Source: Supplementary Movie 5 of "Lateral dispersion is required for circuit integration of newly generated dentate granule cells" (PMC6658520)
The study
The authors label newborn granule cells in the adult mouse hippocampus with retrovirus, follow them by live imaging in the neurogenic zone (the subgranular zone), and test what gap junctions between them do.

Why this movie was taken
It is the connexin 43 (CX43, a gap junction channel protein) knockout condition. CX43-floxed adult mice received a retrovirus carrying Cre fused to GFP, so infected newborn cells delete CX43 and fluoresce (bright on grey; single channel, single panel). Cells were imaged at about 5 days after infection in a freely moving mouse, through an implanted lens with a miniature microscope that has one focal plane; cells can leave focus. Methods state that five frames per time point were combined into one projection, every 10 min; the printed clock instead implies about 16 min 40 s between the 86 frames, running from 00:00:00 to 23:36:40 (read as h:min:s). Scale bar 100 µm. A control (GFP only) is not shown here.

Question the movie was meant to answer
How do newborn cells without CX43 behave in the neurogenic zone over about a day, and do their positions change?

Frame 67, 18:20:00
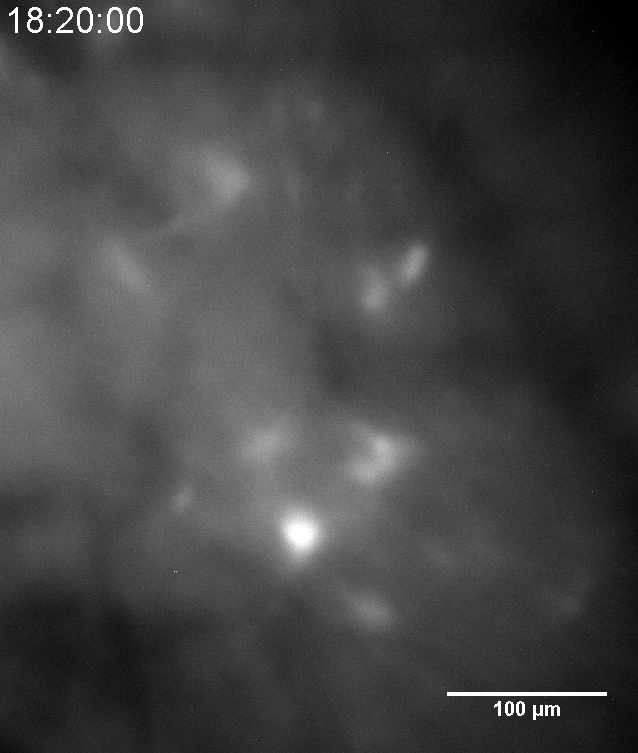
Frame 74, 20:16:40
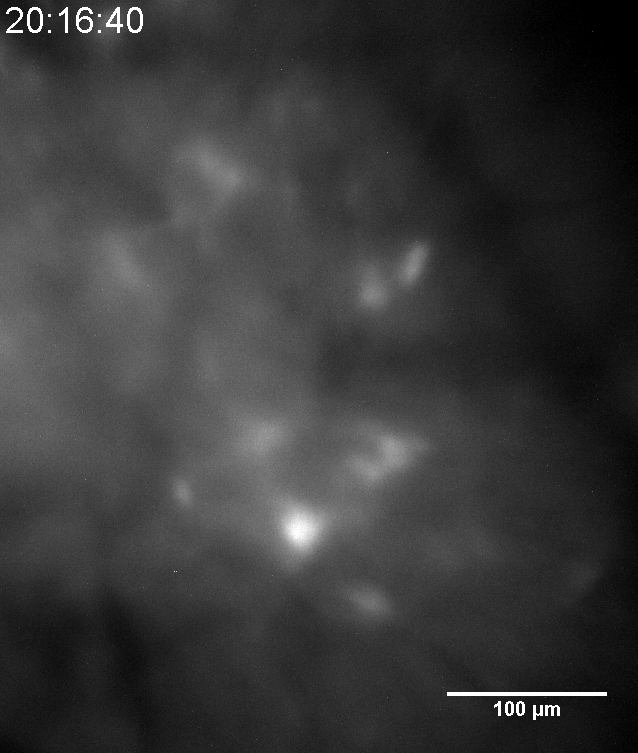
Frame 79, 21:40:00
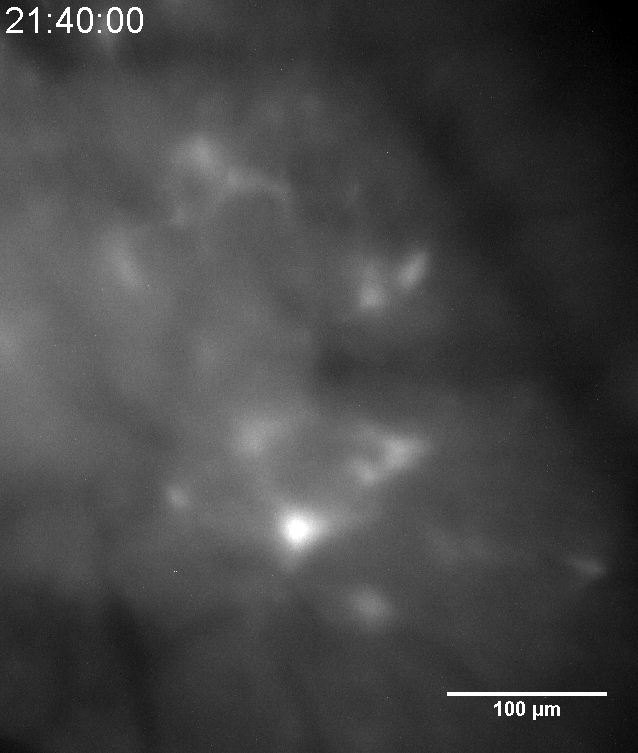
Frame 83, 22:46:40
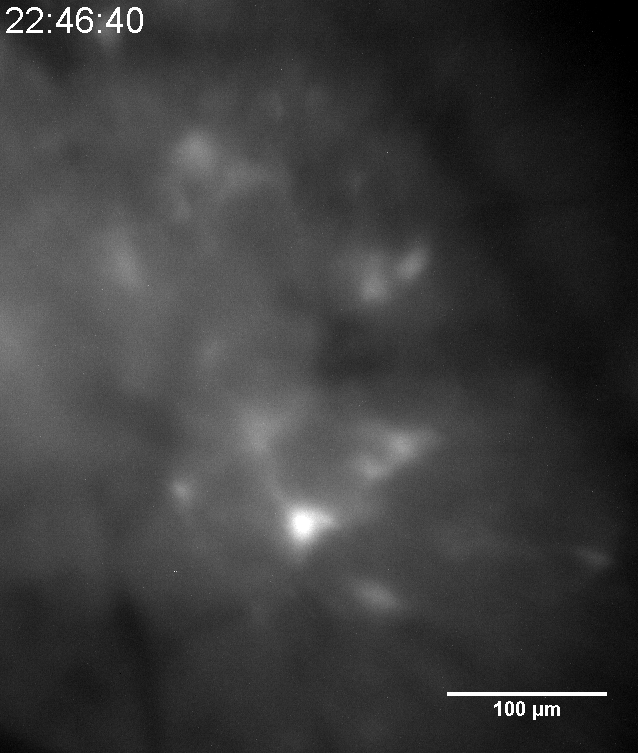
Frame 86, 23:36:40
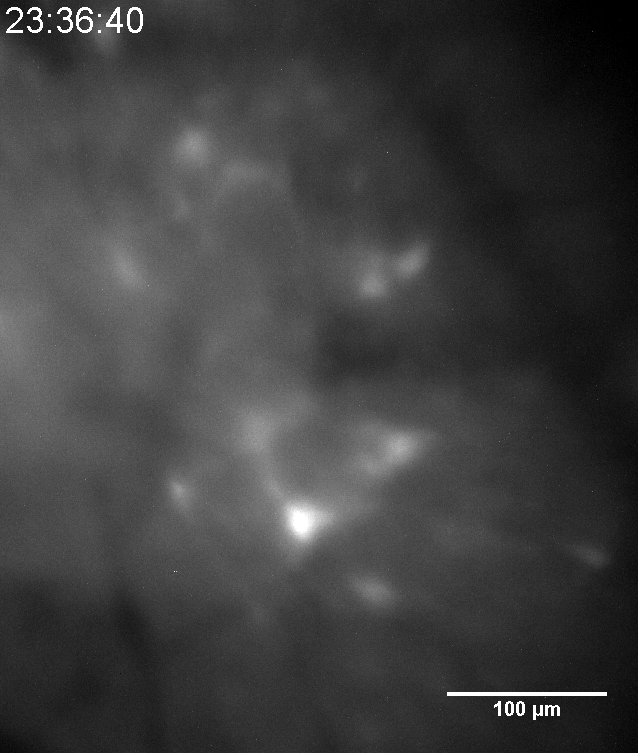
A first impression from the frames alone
A cell given Cre appears to move its soma late, leaving a process across its old site. Frames: the body is wide at 18:20, becomes an oblique streak by about 20:16, gathers into a rounder body by 21:23, and is compact at 23:36 about 25-35 µm from its earlier site. A pale arched process remains on the opposite side. The nearby outer dim cell stays nearly in place, so bulk tissue shift is a poor explanation. Established knowledge: migrating neurons move the soma into a leading process and can leave a trailing one. Inference: a cell expected to lack CX43 can still translocate after about 18 h of near-stillness. Any CX43 requirement would then concern how often or how far cells move rather than the ability to move; residual CX43 protein is another possibility. A second cell entering focus could mimic the sequence.

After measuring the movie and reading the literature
One CX43-knockout newborn neuron shifts its body
One newborn hippocampal neuron, expected but not shown to have lost the gap-junction gene CX43, stretches along an arm and its bright body ends about 30 µm away with a pale extension left at the old place, much as one cell does in the unmodified control movie.

What cannot be tested comes first: this movie has no nuclear marker, no depth information and no CX43 stain, so neither nuclear movement nor loss of CX43 in this cell is shown, and there is no second knockout movie.

What is seen is one cell, out of six that could be tracked, that changes place by stretching and regathering. Until about frame 65 it is a compact body with some 10 µm of slow drift and reshaping. By frame 67 two arms are visible on its left. It then lengthens from 23 to 51 µm at nearly constant width, and by frame 86 a round 18 µm body lies 28-32 µm from the earlier site. Two reference cells moved 1.7 and 3.2 µm without any correction over the same time. Light lost at the old site (31 units) matches that gained at the new one (35), and a pale process lies across the old site.

The simplest reading is soma translocation, the ordinary step of a migrating neuron. Control Movie 1 supports it: one of nine tracked cells puts out an arm, becomes a streak and regathers at its far end.

Several measurements go the other way. The brightness peak jumps about 15 µm in a single frame. The old site never falls to background. Total light in the region rises late and a reference cell dims. A two-component description fits fairly well, with the first component fading in place. Against a pure cross-fade, the second component keeps advancing and narrowing and the intermediate frames are bridged. I put a single translocating cell at about 0.65 and two overlapping cells at about 0.25.

On CX43, the claim has to stay narrow. The paper says dispersal is reduced, not absent, and Fig. 3b plots knockout displacements of about 10-70 µm, mean near 35; this cell's 38 µm is typical, although it is not one of the five numbered cells. In this movie 3 of 6 cells moved more than 20 µm, so continued movement is no exception. Whether CX43 sets the frequency of steps was not measured. The nearest outside result opened, PMC5335612, shows a soma moving along its dendrite in slice culture; what is left as new is only the description of one such step in a Cre-GFP cell in vivo.

Two cautions: Fig. 3b's control (about 110 µm) does not match Fig. 1e (about 65 µm) though said to be shared, and figure and movie clocks seem to disagree, so '18 h' of waiting is unreliable.

Verdict: a real displacement, probably a normal step, of modest interest.

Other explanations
1) Two overlapping cells, one leaving or entering focus: about 0.25. For: in the two-Gaussian fit the old component stays near 25-30 µm and fades (amplitude 43 to 13) while a broad second component is already fitted at 44-54 µm in frames 61-73 (its width at the fit limit); two-component NMF leaves 6% of variance, closer to my synthetic cross-fade (0.2%) than to a synthetic moving blob with residual (22%); total light rises late. Against: the second component moves late from 47 to 59 µm and narrows from 16 to 8 µm, NMF improves to 1% with a third component, frames 74-76 show a bridged streak, and disc light is conserved. A pure cross-fade between fixed cells is disfavoured; two cells with one moving is not excluded.
2) Local focus or tissue change: about 0.08. For: dimming of the right pair cell, 12.5 µm late shift of the middle cell, lag-4 correlation of background below the target falling to 0.75 at frames 72-74 (though also at 62). Against: the references and above-right texture (0.81-0.93) hold.
3) GFP redistribution in an outgrowing arm without nuclear movement: about 0.02. Against: an 18 µm round body forms at the far end.

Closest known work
PMC5335612 (opened) is the nearest outside paper: in one example cell in slice culture, the soma moved along its primary dendrite to the first branch point over 8-10 dpi. Same: a young granule cell's soma shifts along its own process. Differs: slice culture, older cell, days not hours, no CX43 manipulation.
PMC6658520 (source, opened): same dataset; plots non-zero knockout displacement without describing this step.
PMC7490296 (title and abstract only): neurons alternate leading-process extension and cell-body translocation. PMC6155008 (title and abstract only): CX43 controls neural crest migration via N-cadherin transcription.
Left as new: the frame-by-frame description of one such step in one Cre-GFP cell of a CX43-floxed mouse in vivo. That knockout cells still move is already plotted.

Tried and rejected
Bulk drift (uncorrected references 1.7 and 3.2 µm). Pure cross-fade of fixed blobs: disfavoured, not excluded as part of the explanation; NMF and two-Gaussian tests were ambiguous and partly went against a single moving cell. Saturation in the target and spliced or repeated frames: not found. The lowest cell's track was discarded (scale-bar contamination, then dimming), the middle cell's track failed in some early frames, and the left pair cell's box was clipped. Speed is about 6 µm/h by the clock or about 10 µm/h at 10-min intervals, both inside the control range in Fig. 1e.

